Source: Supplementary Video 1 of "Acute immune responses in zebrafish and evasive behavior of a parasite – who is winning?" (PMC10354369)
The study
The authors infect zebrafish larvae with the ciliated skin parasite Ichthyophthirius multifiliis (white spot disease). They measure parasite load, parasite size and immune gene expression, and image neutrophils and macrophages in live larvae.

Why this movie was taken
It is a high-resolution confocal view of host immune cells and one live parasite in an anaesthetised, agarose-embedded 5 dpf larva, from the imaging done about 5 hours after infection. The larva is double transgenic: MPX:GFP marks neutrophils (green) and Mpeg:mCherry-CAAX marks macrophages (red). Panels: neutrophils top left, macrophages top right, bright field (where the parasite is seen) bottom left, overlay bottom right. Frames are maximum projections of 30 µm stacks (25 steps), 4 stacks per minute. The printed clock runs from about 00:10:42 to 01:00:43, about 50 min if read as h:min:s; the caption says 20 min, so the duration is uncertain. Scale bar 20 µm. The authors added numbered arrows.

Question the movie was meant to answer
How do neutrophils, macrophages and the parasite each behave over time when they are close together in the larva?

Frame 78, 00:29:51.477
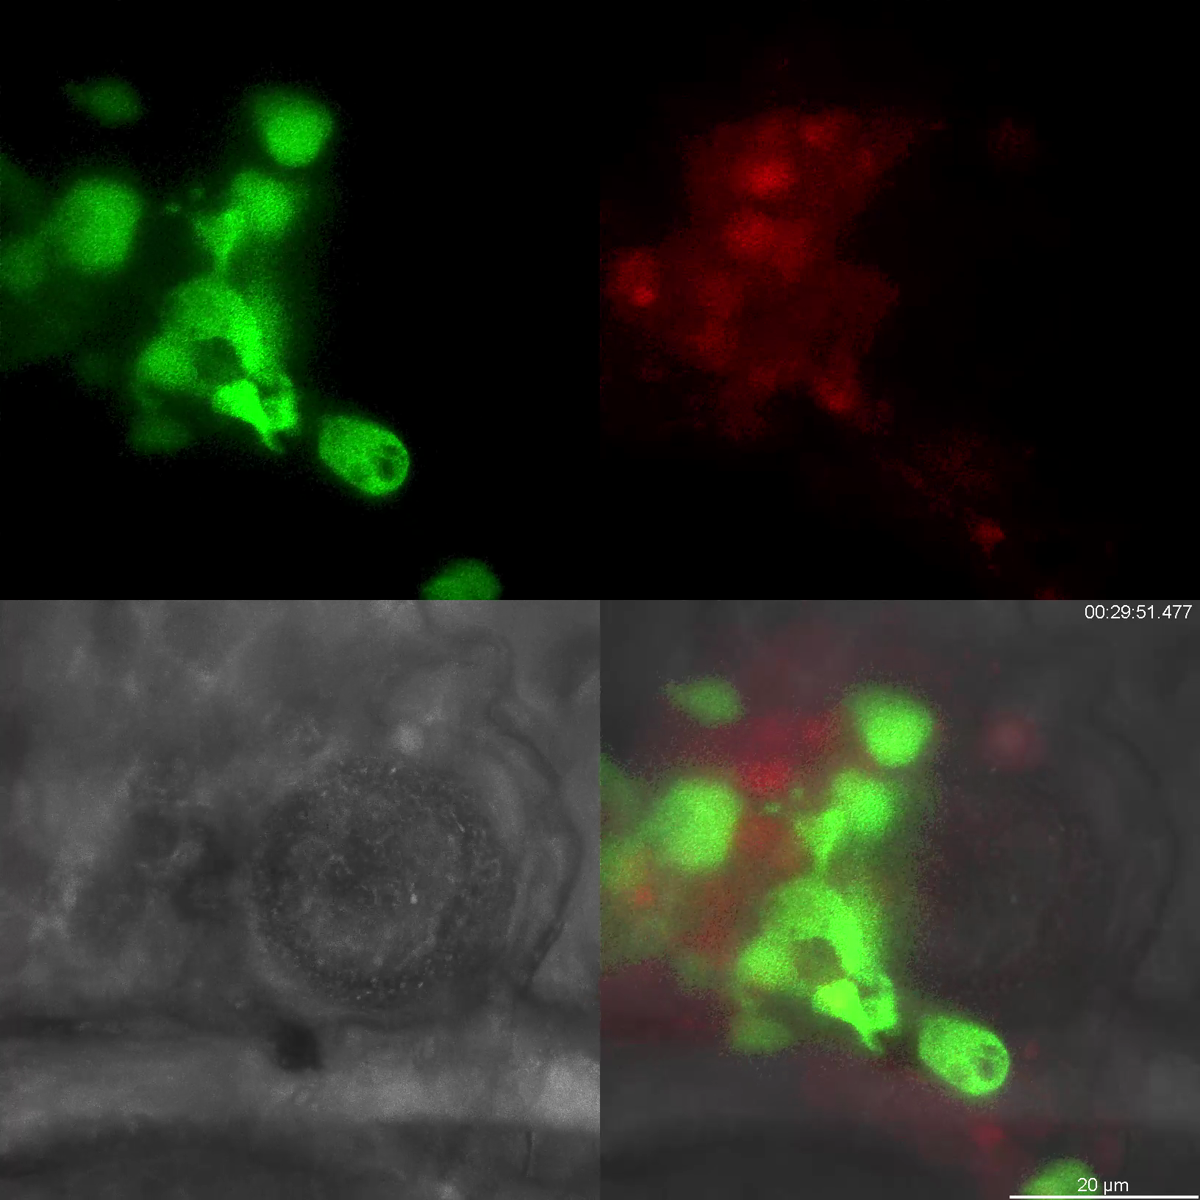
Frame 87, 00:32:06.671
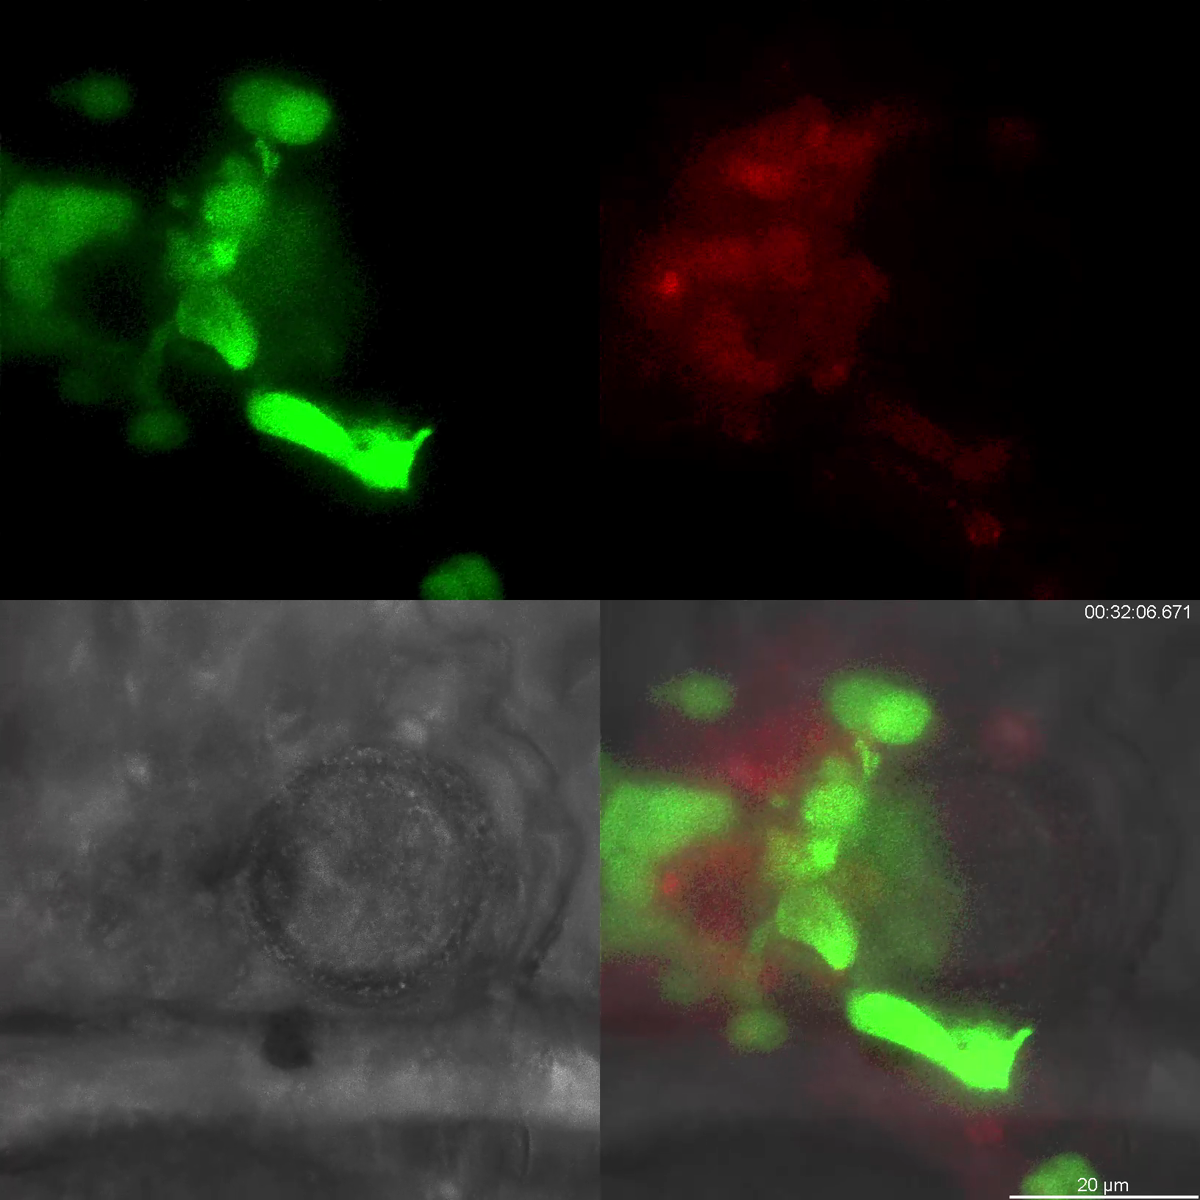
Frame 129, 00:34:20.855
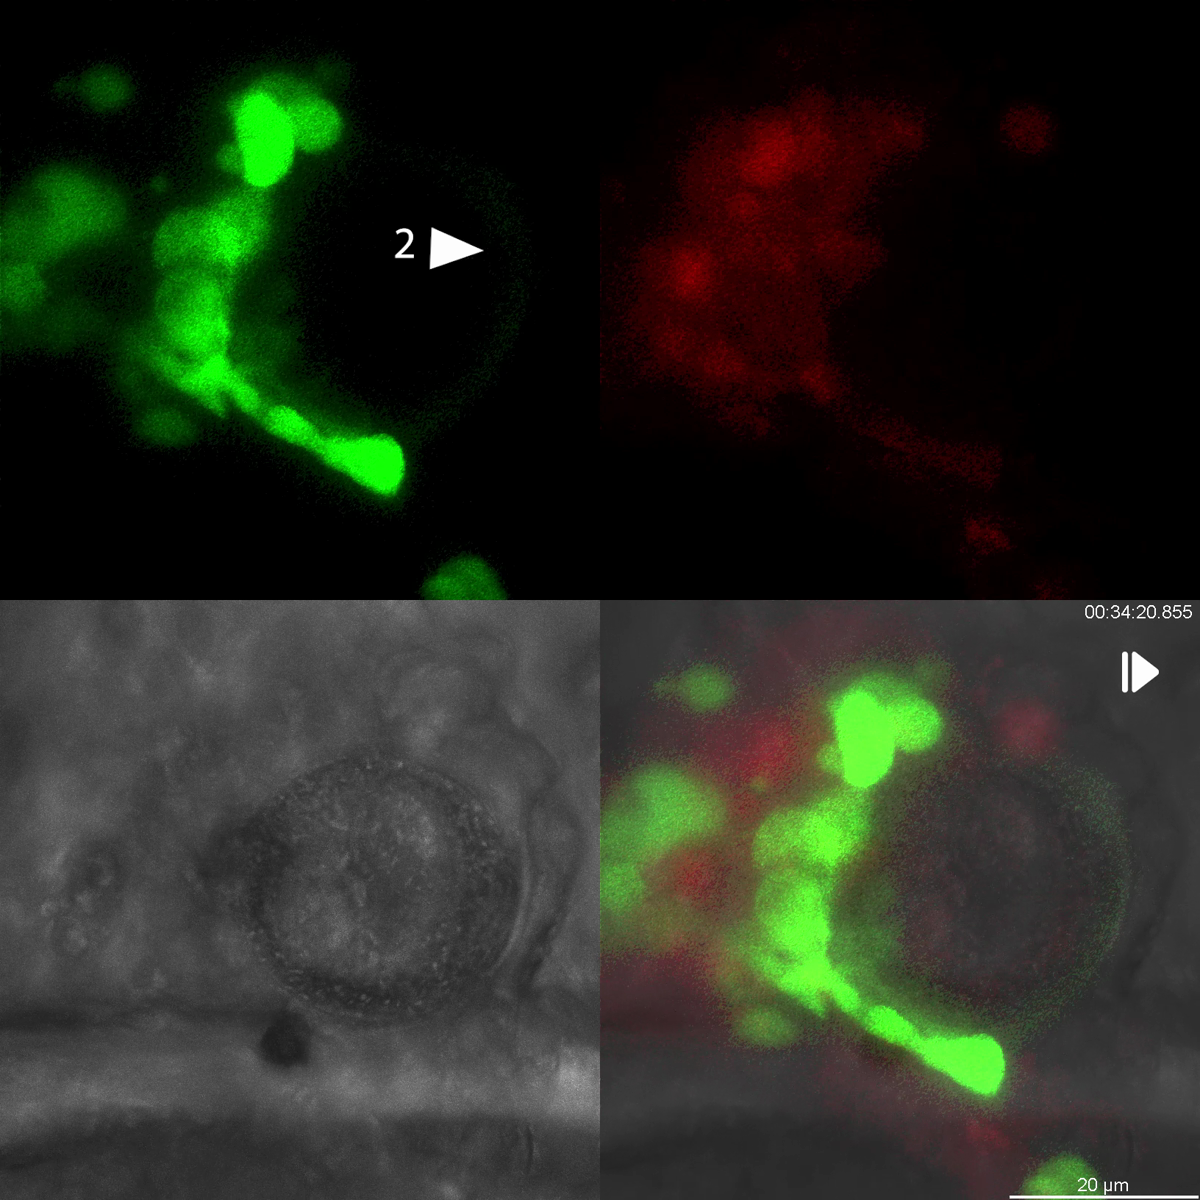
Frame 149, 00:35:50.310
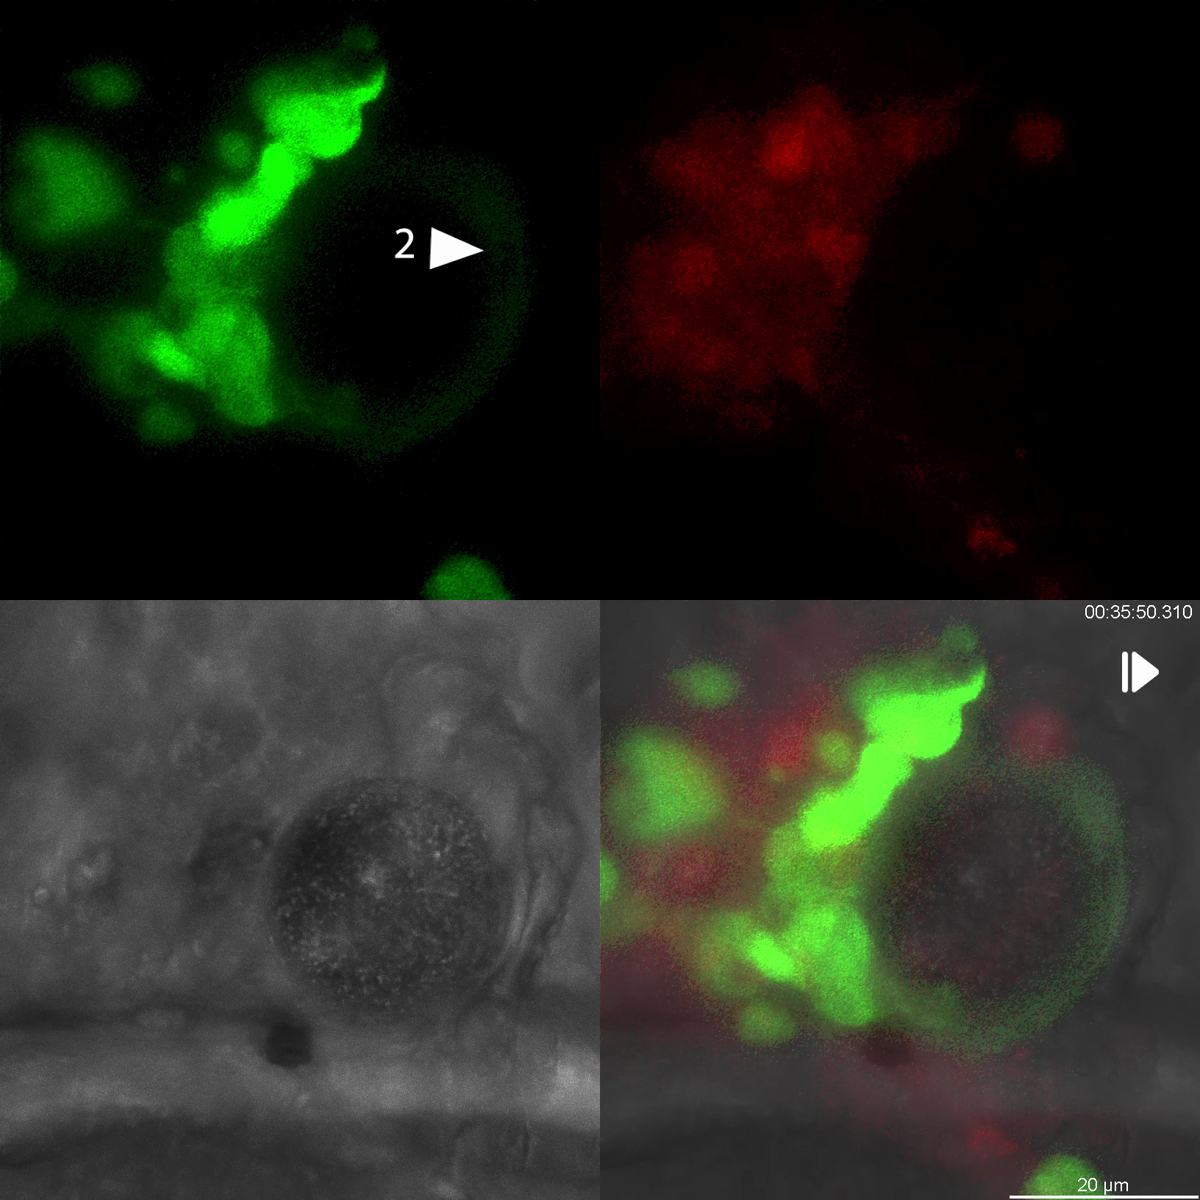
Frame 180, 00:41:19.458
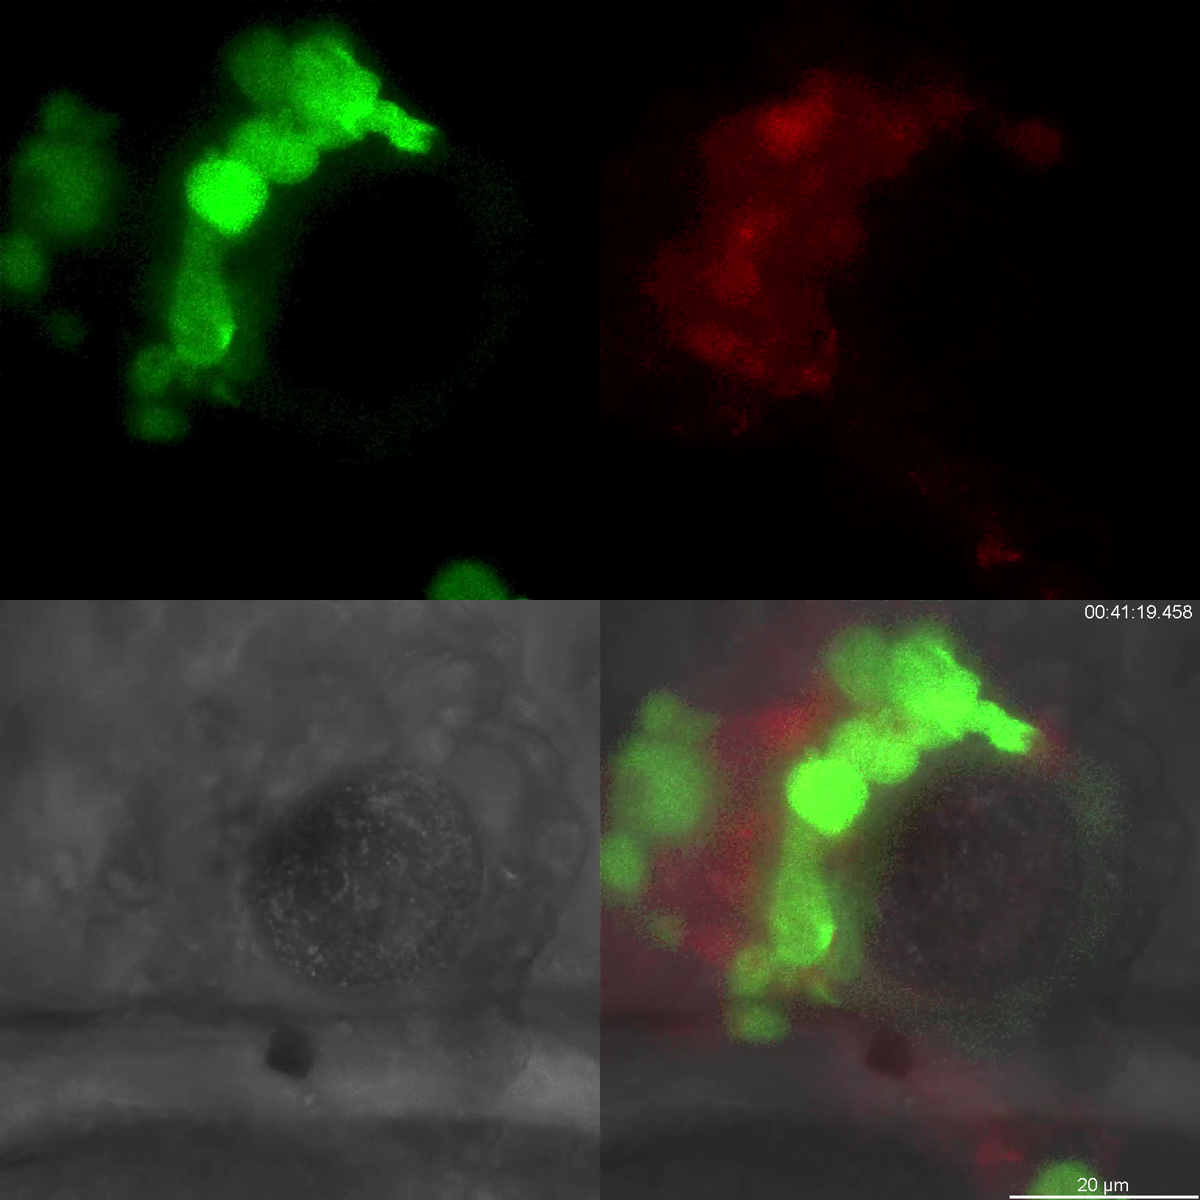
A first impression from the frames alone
MPX:GFP forms a transient rim around the parasite where no whole neutrophil is visible. Seen: a faint rim strengthens from about 33:06, forms a crescent several micrometres thick by 35:35-37:04, weakens across the recording gap and is nearly gone by about 43-45 min, while neutrophils stay bright. Inference: neutrophils leaked or shed cytosol into the pocket, where beating cilia spread it until it drained or degraded. The rim would then act as a fluid tracer, showing that the pocket is continuous and exchanges within minutes. A very thin neutrophil sheet, or GFP bound to the parasite surface, is still possible. GFP alone does not show extracellular traps.

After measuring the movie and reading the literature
Dying neutrophil briefly stains the parasite's fluid pocket
In one larva, a faint green ring appears around a skin parasite in the same 15-second scan as a burst of green fragments, brightens for about three minutes and fades over several more; the authors already marked this ring and attributed it to a dead immune cell.

What cannot be tested comes first. There are no single optical sections, no membrane or DNA marker, no bleaching and no second fluorescent movie. Everything below concerns one episode in one larva.

The parasite lies in a small fluid pocket, with neutrophils packed along one side. The first reader saw a faint green rim appear around it, thicken and fade. That is correct. Before 32:51 the far and lower parts of the pocket hold no measurable GFP, even when nearby neutrophils are as bright as later. In the stack at 32:51, specks appear along the far wall together with the first faint rim. One stack later the specks are gone and faint signal occupies all nine far-side sectors. The rim stays flat for about 30 seconds, then grows about sevenfold, with small dips, to a peak near 36:05. It is declining before the recording gap and has nearly gone by 43-44 min. Many frames here are held duplicates, so the rise rests on about 21 true stacks.

Leaked cytosolic GFP is the best explanation. The rim has no edges or cell body, lies between parasite and wall, fills a wall corner that a neutrophil vacates, and keeps no fine texture between stacks, although noise limits that test. A thin sheet or surface binding remains possible.

The reader's further steps are weaker. Diffusion alone would spread GFP this far within one scan, so stirring by cilia is not shown. Loss over minutes could be drainage, degradation, uptake or partly a focus change: total signal drops across the gap. The late rise does not fit a single instantaneous burst, and its source is unknown.

I tested one candidate source and it failed. The brightest lower neutrophil disappears between two stacks about two minutes after the specks. However, a bright cell in the adjoining cluster enlarges at that same step, as retraction would give, and the rim gains no more then than in the step before.

The finding is not new. The authors' arrow 2 points at this rim. Their caption reports a dead neutrophil and "subsequent green coloration in the interstitial space", and their Results give the same explanation. The figures viewed do not show the rim. Release of cell contents by swarming zebrafish neutrophils is also published (PMC8298094). What remains is a time course and the fading: a small addition to an observation the authors made themselves.

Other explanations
1. Thin neutrophil sheet, about 9%. For: neutrophils do spread over this parasite at other times, and single sections are lacking. Against: those are patchy, edged and mobile; the rim covers all 9 sectors and fades in place, without persistent fine texture.
2. GFP bound to parasite surface or cilia, about 7%. For: ring shape; a rotating surface would also lose stack-to-stack texture, so a check does not exclude it. Against: a band several µm wide that fills the wall corner.
3. Scatter, glare or display gain, about 1%. Against: absent at matched brightness. The 0.51 correlation with total GFP is in its favour but weak.
4. Focus or geometry alone, about 3%. The parasite looks smaller in bright field around frames 146-156, which widens the visible space and may add to the rise and to the loss across the gap; it does not create the step from zero at frame 89.
5. Second neutrophil lysing at frames 136-139 as a later source: not supported. The lower cell does vanish in one stack (lower-box GFP 18.8 -> 9.3 x10^5; total -6.5 x10^5), but a bright cell enlarges next to it in the cluster at the same step (area above threshold 2573 -> 3834 px), as retraction would give, and the rim step is no larger (+95) than the one before (+103).
6. Extracellular traps: cannot be tested with GFP alone.

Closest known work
PMC10354369 (opened): the nearest; same film, same event, same explanation. Left over: only the measured time course and the fading.
PMC8298094, Isles 2021 (opened): zebrafish mpx:GFP swarm neutrophils release cytoplasmic balloons and debris, some propidium-iodide positive. Same reporter and release of cell contents; differs in being a wound, with no enclosed space filling with GFP in the passages read.
PMC6133357, Jorgensen 2018 (opened): MPO:GFP neutrophils counted around the same parasite in adult fins; no leaked GFP in the passages read.
Ewing 1985 and Cross 1994, cited by the source for leucocyte breakdown in the interstitial space: known only through the source.

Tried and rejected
Scatter from bright neutrophils (matched-brightness control). Macrophage rim (red at most 0.2 levels). Earlier repeats of the rim: none; the 18-24 min signals are crawling cells. Travelling front showing ciliary flow: none resolved at 15 s. Second lysis at frames 136-139: offered in the first draft, withdrawn after checks. Mass balance: impossible with saturated maximum projections. Other movies: no fluorescence.

